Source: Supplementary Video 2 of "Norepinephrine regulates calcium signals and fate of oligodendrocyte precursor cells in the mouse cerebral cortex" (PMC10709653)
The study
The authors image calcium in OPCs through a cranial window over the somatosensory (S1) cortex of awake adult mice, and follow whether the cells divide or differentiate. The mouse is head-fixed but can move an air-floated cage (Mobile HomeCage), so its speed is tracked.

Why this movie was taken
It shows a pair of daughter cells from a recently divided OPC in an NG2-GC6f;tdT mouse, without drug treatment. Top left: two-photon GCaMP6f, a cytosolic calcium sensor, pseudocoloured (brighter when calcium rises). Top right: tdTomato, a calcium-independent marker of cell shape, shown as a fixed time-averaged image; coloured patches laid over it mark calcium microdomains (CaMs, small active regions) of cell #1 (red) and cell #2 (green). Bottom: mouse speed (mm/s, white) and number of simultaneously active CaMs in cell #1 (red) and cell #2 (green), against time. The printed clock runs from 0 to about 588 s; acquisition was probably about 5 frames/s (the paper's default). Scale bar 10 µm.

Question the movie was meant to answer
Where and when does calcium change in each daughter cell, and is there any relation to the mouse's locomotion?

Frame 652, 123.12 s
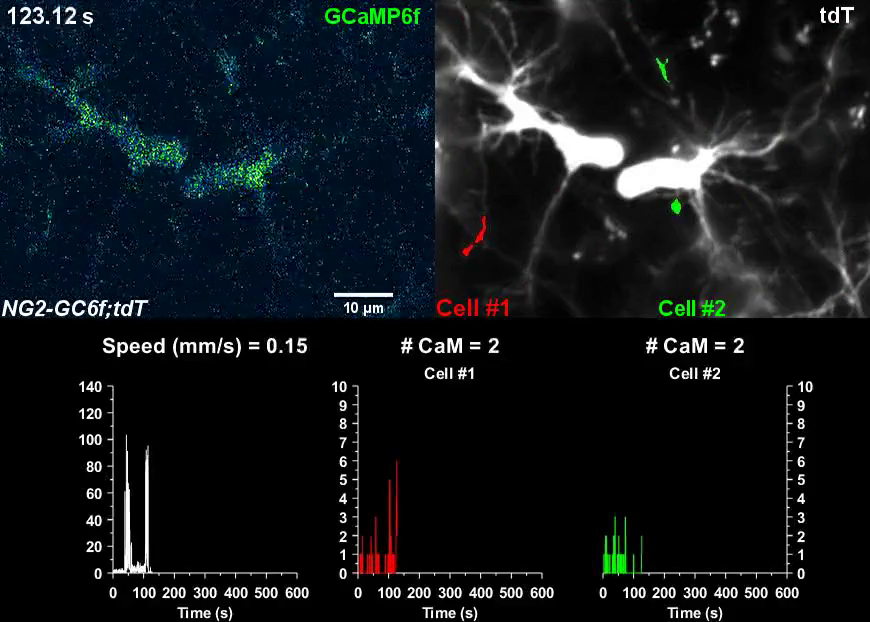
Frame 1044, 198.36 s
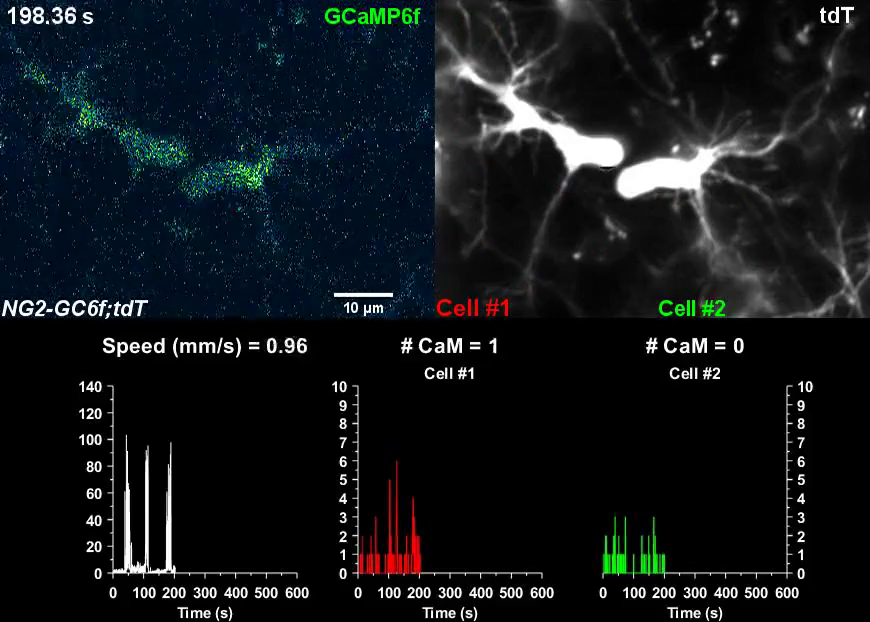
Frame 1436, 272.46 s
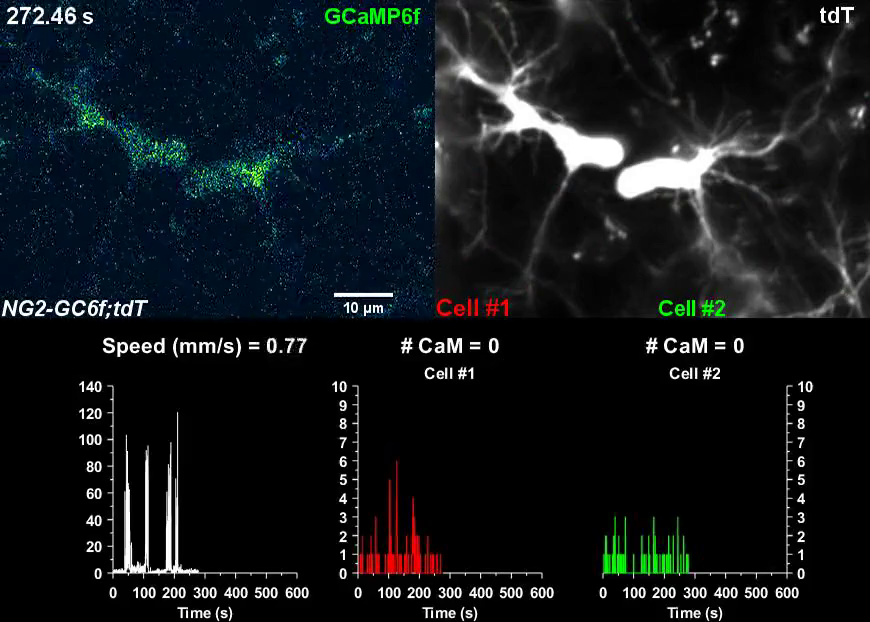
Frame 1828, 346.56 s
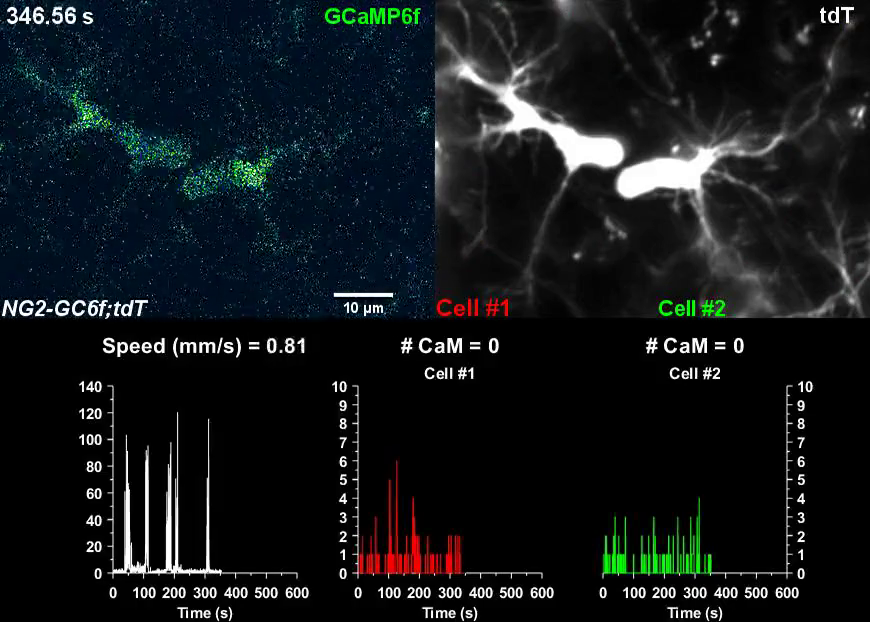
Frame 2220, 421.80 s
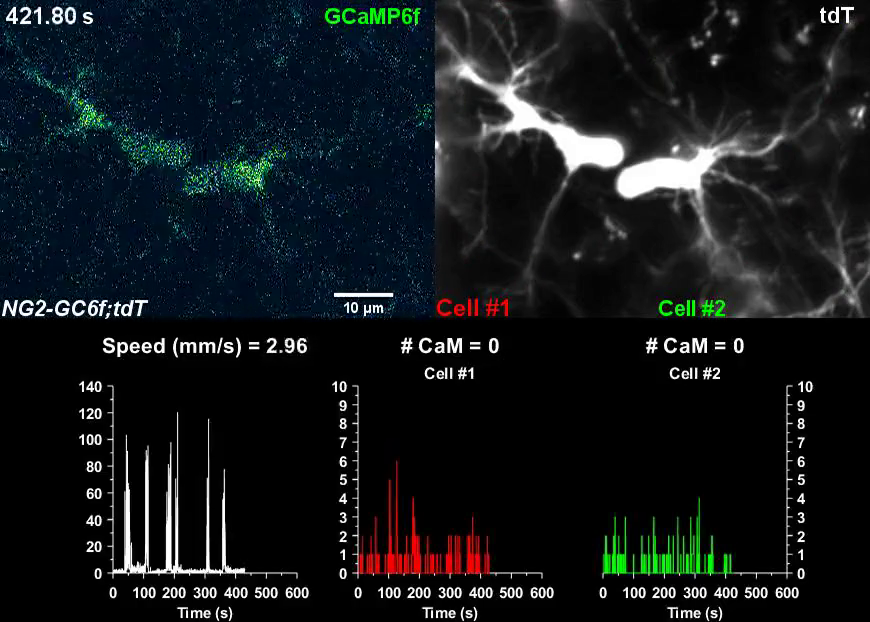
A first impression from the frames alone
One segment of cell #2's process holds calcium raised for about a minute and is mostly missed by the microdomain count. The notes measure a GCaMP6f rise of about 20–40% from about 268 to 326 s that neighbouring segments do not share. The process is marked at 285.00 s, and its signal is still visible at 319.20 s when cell #2 reads 0. Most marked events in this pair are much briefer. The rise starts about 30 s before the fifth run and outlasts it, so running did not start it. Inference: sustained entry, store-linked refilling or prolonged local input could keep one compartment raised. A detector tuned to brief transients or using a sliding baseline could miss such a mode. Slow focus drift could exaggerate it.

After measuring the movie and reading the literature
Minute-long calcium rise in one glial process
In one newly born daughter of a dividing oligodendrocyte precursor cell, one 5 to 9 micrometre stretch of a branch kept its calcium-sensor brightness nearly doubled for about 57 seconds, once in ten minutes and beginning at rest, while the authors' detector logged only about 10 seconds of it.

This rests on one event in one segment of one of two sister cells. The decisive test, tdTomato in that segment over time, cannot be run because the movie shows only an average. No test of mechanism is possible.

What is seen: about 10 um beyond the far pole of cell #2, a stretch of process brightens abruptly at 268-270 s and returns to baseline at about 327 s. The background-subtracted rise is about 85-88%; the reader's 20-40% fits the value without subtraction. In the authors' marked region, 44 of 50 samples are above the usual range. The trace is lumpy, so one plateau or a dense train of events both fit.

The rise is local but graded. Soma, pole, proximal process and another process are flat; the adjoining stretch rises 29%. The distal edge is uncertain because the process is dim there. Image position is steady and nine references predict no rise, but the proximal profile widens by about 20% and the distal centre shifts 0.65 px, so thickening or local focus change stays open. A looser filter finds a bigger rise on cell #1's thick branch during the first run, so size alone is not special.

Running did not start it: the fifth run appears about 31 s later. A step up at that run is possible.

The display marks the segment in 9 of about 50 raised samples, from 279 to 290 s. Supplementary Fig. 2n, evidently this recording, has the same short bar. Methods describe detrending, tdTomato subtraction, a 5-z peak and a 1-z end. Why the rest is unmarked is unknown; near the run it may be a correct tdTomato subtraction. My imitation did not reproduce the marks.

Long local events are already in this dataset. Supplementary Fig. 2m, the OPC before division, has a few microdomains active for up to about 50 s at rest. The text gives a mean near 1.3 s and the histogram groups everything above 4 s.

In other movies, 0 of 4 show a clear spontaneous repeat; Video 3 has 3 weak candidates, and all 8 hits in Videos 6 and 7 follow phenylephrine. Only one other in vivo OPC was available. Store-linked local transients are known in cultured oligodendrocytes, but nothing here links them to this event.

Verdict: the brightness change is confirmed; that it is calcium is likely; its cause is untested. It is a further case of a slow event already plotted in the supplement.

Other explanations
1. Train of brief transients rather than one plateau (about 40% within the calcium reading). For: three peaks. Against: 5.7-s means stay raised. Needs full-rate data.
2. Local focus tilt (about 10%). For: process dims beyond the segment, a debris spot brightens, small distal centroid shift. Against: references flat, onset not at a run.
3. Transient thickening or passing material (about 12%). For: about 20% widening proximally; no tdTomato over time. Against: no widening distally where the rise is largest; full return; part accepted after tdTomato subtraction. A brighter out-of-focus halo could also widen the profile.
4. Video, compression or colour-map artefact (under 3%). Against: single place over about 50 samples with steady background.
5. Running as the trigger of onset: against, onset precedes the run by about 31 s. A boost at run 5 is possible, 1 of about 9 plotted runs; the segment stays flat at the others.

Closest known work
PMC10709653 (source, opened): nearest. Supplementary Fig. 2m shows local events of roughly 10-50 s in the mother OPC and 2n a shortened bar for this very event. Left as new: only the full 57-s extent in one segment and that 9 of about 50 raised samples are marked.
PMC7438061 (opened by passages): spontaneous local transients in processes of cultured rat oligodendrocytes, needing store-operated entry and store release. Differs: culture, no neurons; durations not found in passages read.
PMC5052029 (abstract only): synaptic input gives global and dendritic calcium signals in NG2 cells; rapid and evoked.
PMC5585307 (abstract only): store-operated entry in optic-nerve glia; mechanism lead only.
Coverage was limited to 10 or fewer open-literature searches.

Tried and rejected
Whole-field lateral motion and shared brightness or focus change did not explain the rise. Running as trigger of onset, and whole-cell elevation, rejected. Sliding baseline as cause of the miss: not what Methods describe. Imitation of the 5-z rule failed to reproduce even the marked part. Video 3 candidates judged weak. Local thickening could not be rejected, given the proximal widening.

